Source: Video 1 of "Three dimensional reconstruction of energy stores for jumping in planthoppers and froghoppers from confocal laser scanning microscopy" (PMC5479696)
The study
The authors use confocal scans to reconstruct the internal skeleton, tendons and muscles of the thorax in jumping planthoppers and froghoppers, and ask how these parts work in jumping with the hind legs.

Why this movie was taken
To complement the scans of prepared specimens with a view of the thorax in a living insect during natural jumping movements. It shows an adult planthopper, Issus coleoptratus, filmed with a Photron Fastcam SA3 high-speed camera on a stereo microscope. It is a single greyscale panel with no stain, fluorescent marker, labels or clock; brightness is only light from the body surface and what shows through it. The paper says part of the ventral metathorax is transparent membrane through which the paired trochanteral depressor muscles are visible; a ventral view is therefore likely, but the caption does not state the view. Paired pleural arches (internal skeleton) and hind coxae (basal leg segments) are the parts of interest. Recorded at 30,000 frames per second, 0.03 ms exposure; many file frames are repeats, so real time per file frame is uncertain. No scale given.

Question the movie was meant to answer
Do the metathoracic skeleton and hind-leg bases change shape or position during jumping movements, and if so where, when, and how do the two sides compare?

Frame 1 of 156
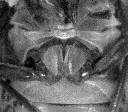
A planthopper jumps by catapult, and this movie looks at the thorax that stores the energy. In other work on *Issus*, the hind legs are first cocked by levation at the coxo-trochanteral joints. Large trochanteral depressor muscles then contract slowly while the legs stay cocked, bending the paired pleural arches, which are bow-like struts of stiff cuticle and rubbery resilin linking the hind coxae to the hind-wing hinges. Recoil of the arches drives both trochantera down in about a millisecond, faster than muscle could shorten directly. The experiment asks whether this bending and recoil can be seen in a living insect, and whether the two sides move together.

The metathorax appears nearly symmetrical here, assuming a ventral view with the head toward the pale transverse bands. Paired pale lobes flank a dark midline cleft and probably represent the hind coxal region, perhaps with depressor muscle showing through clear membrane. Dark leg segments run outward from beside their narrowed rear ends, and the broad pale plate behind is probably abdomen. The two legs lie at somewhat different angles. One frame cannot show whether the arches are loaded or relaxed, so this is the reference posture for the lobes, their cleft and the leg bases.

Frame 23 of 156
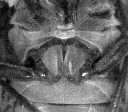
The metathorax holds still over this interval. The pale lobes keep their outline and spacing, the midline cleft between them neither opens nor narrows, and both hind-leg bases stay at the same angles against the abdomen. Only grain-level flicker differs, so neither side has begun a visible release.

This stillness does not mean the muscles are idle. Each recorded image is held for seven or eight file frames, so only three new images arrive here, about 0.1 ms if they are consecutive. In froghoppers the depressor muscles contract for a few seconds before a jump, drawing the coxae forward as the arches load (PMC2584104). Slow bending of the pleural arches could therefore be under way, or already finished and held by the cocked legs, without showing here. A relaxed insect would look the same. The steady posture does give a firm baseline on both sides, against which a fast recoil should stand out.

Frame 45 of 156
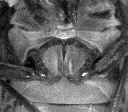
The metathorax is still in its pre-release posture, and neither side shows any change beyond flicker. The two pale lobes keep their outlines and their spacing from the midline cleft. The rear of the coxal region meets the abdomen along the same notched border, and both hind-leg bases hold their angles. The bright glints beside the two leg bases also stay put, so there is no sign of the trochantera rotating or the coxae being pulled inward.

In other work on *Issus*, the propulsive leg movement takes only about a millisecond. Only six new images have arrived since the start, nominally 0.2 ms, which is shorter than that movement and far shorter than seconds of muscle loading. The stillness therefore argues only that rapid recoil has not begun. It fits depressor muscles holding or slowly adding tension against cocked legs, but it cannot distinguish that from muscles at rest. Only later displacement of the skeleton could reveal whether strain is stored here.

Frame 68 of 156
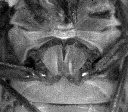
The metathorax remains almost locked in its pre-release posture. Both pale lobes keep their outlines, the cleft between them ends at the same point, and the notched rear border of the coxal region stays in register with the abdomen. Neither femur has swung. The one possible exception comes in the newest image, where the glint at the base of the more transverse leg slips very slightly toward the midline, just beyond its earlier jitter, while the glint at the other base stays put. This could be the first creep of that trochanter, but it is too small to rest on.

The stillness elsewhere means the fast phase of any jump has yet to show in the coxae or legs. Depressor muscles could still be holding tension nearly isometrically, with the pleural arches already bent, because a held load needs no visible movement. A resting insect remains possible. Nine new images since the start cover about 0.3 ms if consecutive, far too little to estimate how long loading lasts.

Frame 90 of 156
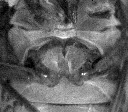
The hind-leg catapult now appears to be releasing: the metathorax leaves its held posture over three new images, about 0.1 ms if consecutive. The base of the more transverse leg moves first, its glint sliding toward the midline and its dark rear border rounding out over the abdomen. The opposite base follows weakly at first and by the end has changed about half as much. These projections are probably trochantera rotating with the adjoining coxae shifting. Both femora lose their sharp outlines in the same images, as expected of legs beginning to swing faster than the exposure can freeze.

The pale lobes also shorten from the rear and the midline cleft becomes shorter. The front edge of the lobe beside the transverse leg has begun to retreat, while its partner's holds. The plates in front have barely moved, so this is local deformation rather than whole-body movement.

The early lead could be a true lag between trochantera, or could partly reflect the legs' different angles to the camera. Recoiling pleural arches could pull on the depressor tendons in this way, but the arches themselves are not resolved. The shrinking lobes may be skeleton moving over them, so they do not prove muscle shortening. The onset favours the earlier stillness having been a loaded hold rather than rest.

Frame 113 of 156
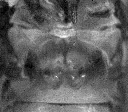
The hind-leg catapult is now driving both legs through their fast swing. The femora beside the coxae and the distal leg segments over the abdomen blur away on both sides in the same recorded images. The curved side rims of the metathorax are uncovered progressively rearward, as expected if both femora are swinging back past them.

The body wall follows, with the side of the more transverse leg still ahead. There the lobe's front edge and the dark arched coxal border retreat steadily through all three new images, while the opposite side hardly moves until the last two. In the final step both sides jump: the coxal border has then moved back by roughly 7% of thorax width on the leading side and 4% on the other, the lobe fronts blur, and the midline cleft reaches farther back. The rounded trochanteral projections also shift rearward, and their glints move or change, consistent with rotation. The plates in front edge slightly headward, by only about 1% of thorax width, so the coxal shift is local.

Recoiling pleural arches probably power this. In a fulgorid planthopper, arches returning to shape push the coxae backward (PMC12293068). Tilt in depth could contribute, and arch shape remains unmeasured. Three new images separate these views, nominally 0.1 ms if consecutive, favouring stored energy over direct muscle shortening.

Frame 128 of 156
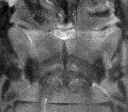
The hind coxal region is now swinging rearward as a pair, as expected if the bent pleural arches are recoiling. Its dark, arched front border retreats from the plates in front, exposing pale cuticle or membrane on both sides and a dark midline wedge. The first of the two new images carries it about twice as far as the second, so the base of the catapult appears to be slowing. By the end the border lies some 14% of thorax width behind its held position. The plates in front and the rear abdominal border shift by only 1–2%, so nearly all of this is coxal. The side of the more transverse leg is still slightly ahead at first, and the two are almost level by the end. In froghoppers, too, the coxae are drawn forward while the muscles load the arches and return when the legs depress (PMC2584104).

The rounded trochanteral regions become more distinct, and their glints change shape, consistent with rotation. Bright narrow structures appear beside one leg base and across the abdomen, possibly leg segments returning to view; they do not match between sides. Rearward shift and tilt in depth remain inseparable, and departing femora may account for some of the exposure. The arches themselves are still not resolved.

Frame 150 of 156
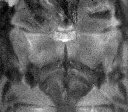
The hind legs swing far into depression, with both proximal segments, probably trochantera leading into femora, drawn together behind the coxae. First they appear as two dark bands reaching back over the abdomen with pale body wall between them. They then swing toward the midline, closing that gap and exposing the abdomen on either side, and end in a narrow, nearly symmetrical funnel. Both sides change in the same recorded images, and the two halves of the coxal border now move back together.

The coxal region keeps moving rearward, but more slowly. Its front border gains further distance from the plates in front over the first two new images and almost none in the last, adding roughly a fifth of the total displacement from the held posture. The plates in front, which had been pushed slightly headward, drift back throughout the interval, by about 2% of thorax width. In the last step they, the cleft and the abdominal border shift together, which means small whole-body movement or tilt. Most coxal displacement therefore preceded this leg convergence, and the slowing is expected if the pleural arches have largely recoiled, though they remain unresolved. The unmatched bright structures weaken as the dark segments appear, favouring passing leg segments or glints over unequal coxal motion.

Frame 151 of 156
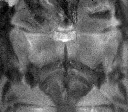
The hind-leg catapult shows no further step here. The coxae, the midline cleft and the proximal leg segments converging behind them match the previous view on both sides. Even the fine grain is the same, unlike the flicker between separate exposures earlier, so this is almost certainly one recorded image shown twice. It is not evidence that the legs have stopped or that the pleural arches have finished recoiling.

The repeated view is still of late depression, with the two leg bases drawn together nearly symmetrically and the front border of the coxal region set well back from the plates ahead. Whether the coxae stay there, rebound or move on with the body needs the next new exposure.

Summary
A planthopper jumps with a catapult. In other work on *Issus*, the trochanteral depressor muscles slowly bend the paired pleural arches against cocked hind legs, and arch recoil then drives both legs down in about a millisecond. The 156 file frames hold only 21 different images, each repeated seven or eight times. If these are consecutive, the whole movie lasts about 0.7 ms and the visible release about 0.3 to 0.4 ms.

From frame 1 to about frame 68 the metathorax and both leg bases held still, consistent with a loaded hold, apart from a barely detectable slip at one leg base in the last image. Release appeared between frames 68 and 90: the base of the more transverse leg bulged first, its partner followed, and both femora blurred together. By frame 113 both legs were swinging fast and the coxal border had begun to retreat on both sides. By frame 128 it lay about 14% of thorax width behind its held position, exposing pale cuticle or membrane. By frame 150 the coxae had moved a little farther and slowed, and the proximal leg segments, probably trochantera and femora, had swung together behind them. Frame 151 repeats that image. Arch recoil is the likely driver, but the arches were never resolved.

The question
The movie answers this partly. The hind-leg bases and coxal region clearly change shape and position. Change starts at the leg bases between frames 68 and 90, spreads forward through frame 113, and becomes a large rearward coxal displacement, fastest between frames 113 and 120. It then slows, with roughly a fifth of the total of about 20% of thorax width added between frames 128 and 150. The plates in front move only 1–2% of thorax width, first headward and then back, so the coxal change is local. The sides are not perfectly synchronous: the base, lobe and coxal border beside the more transverse leg lead by about two images at onset, near 0.07 ms if consecutive. The lag shrinks to less than one image by frame 120, and the ending is nearly symmetrical. Femoral blur starts on both sides in the same image.

The movie shows no slow loading. It cannot separate rearward movement from tilt in depth, or show arch bending directly. Without a scale, absolute speed and distance remain unmeasured.

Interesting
1. One side began first, yet the two finished together (frames 75 to 150). Nymphs of this group couple their trochantera with gears (PMC8714067), which *Issus* adults lack. Adults may rely on shared neural timing or midline contact; in a fulgorid planthopper the coxae are fastened together at the midline (PMC12293068), and in a ricaniid intermeshed coxal microtrichia are thought to help synchrony (PMC12024582). The early lead is clear in the images, but the legs' different angles to the camera could exaggerate it. Filming several jumps with marked trochantera, with midline contact blocked, could test this.

2. The leg bases changed before the coxal border moved far (frames 75 to 120). In a fulgorid planthopper, trochanter rotation precedes visible arch deformation by 0.2–0.4 ms (PMC12293068). The trochantera may unlock first, letting the coxae recoil. I am moderately sure of the order, since small early coxal retreat is already present at frame 83 on one side. Marked points filmed from two angles would resolve it.

3. The plates in front nudged headward as the coxae kicked rearward, then drifted back as the legs converged (frames 98 to 150). This could be reaction to the recoil followed by deceleration of the legs, in an insect that is probably restrained because it barely leaves its place. The shift is clear, its cause a guess. Force recording with synchronized side-view filming, with and without restraint, would help.

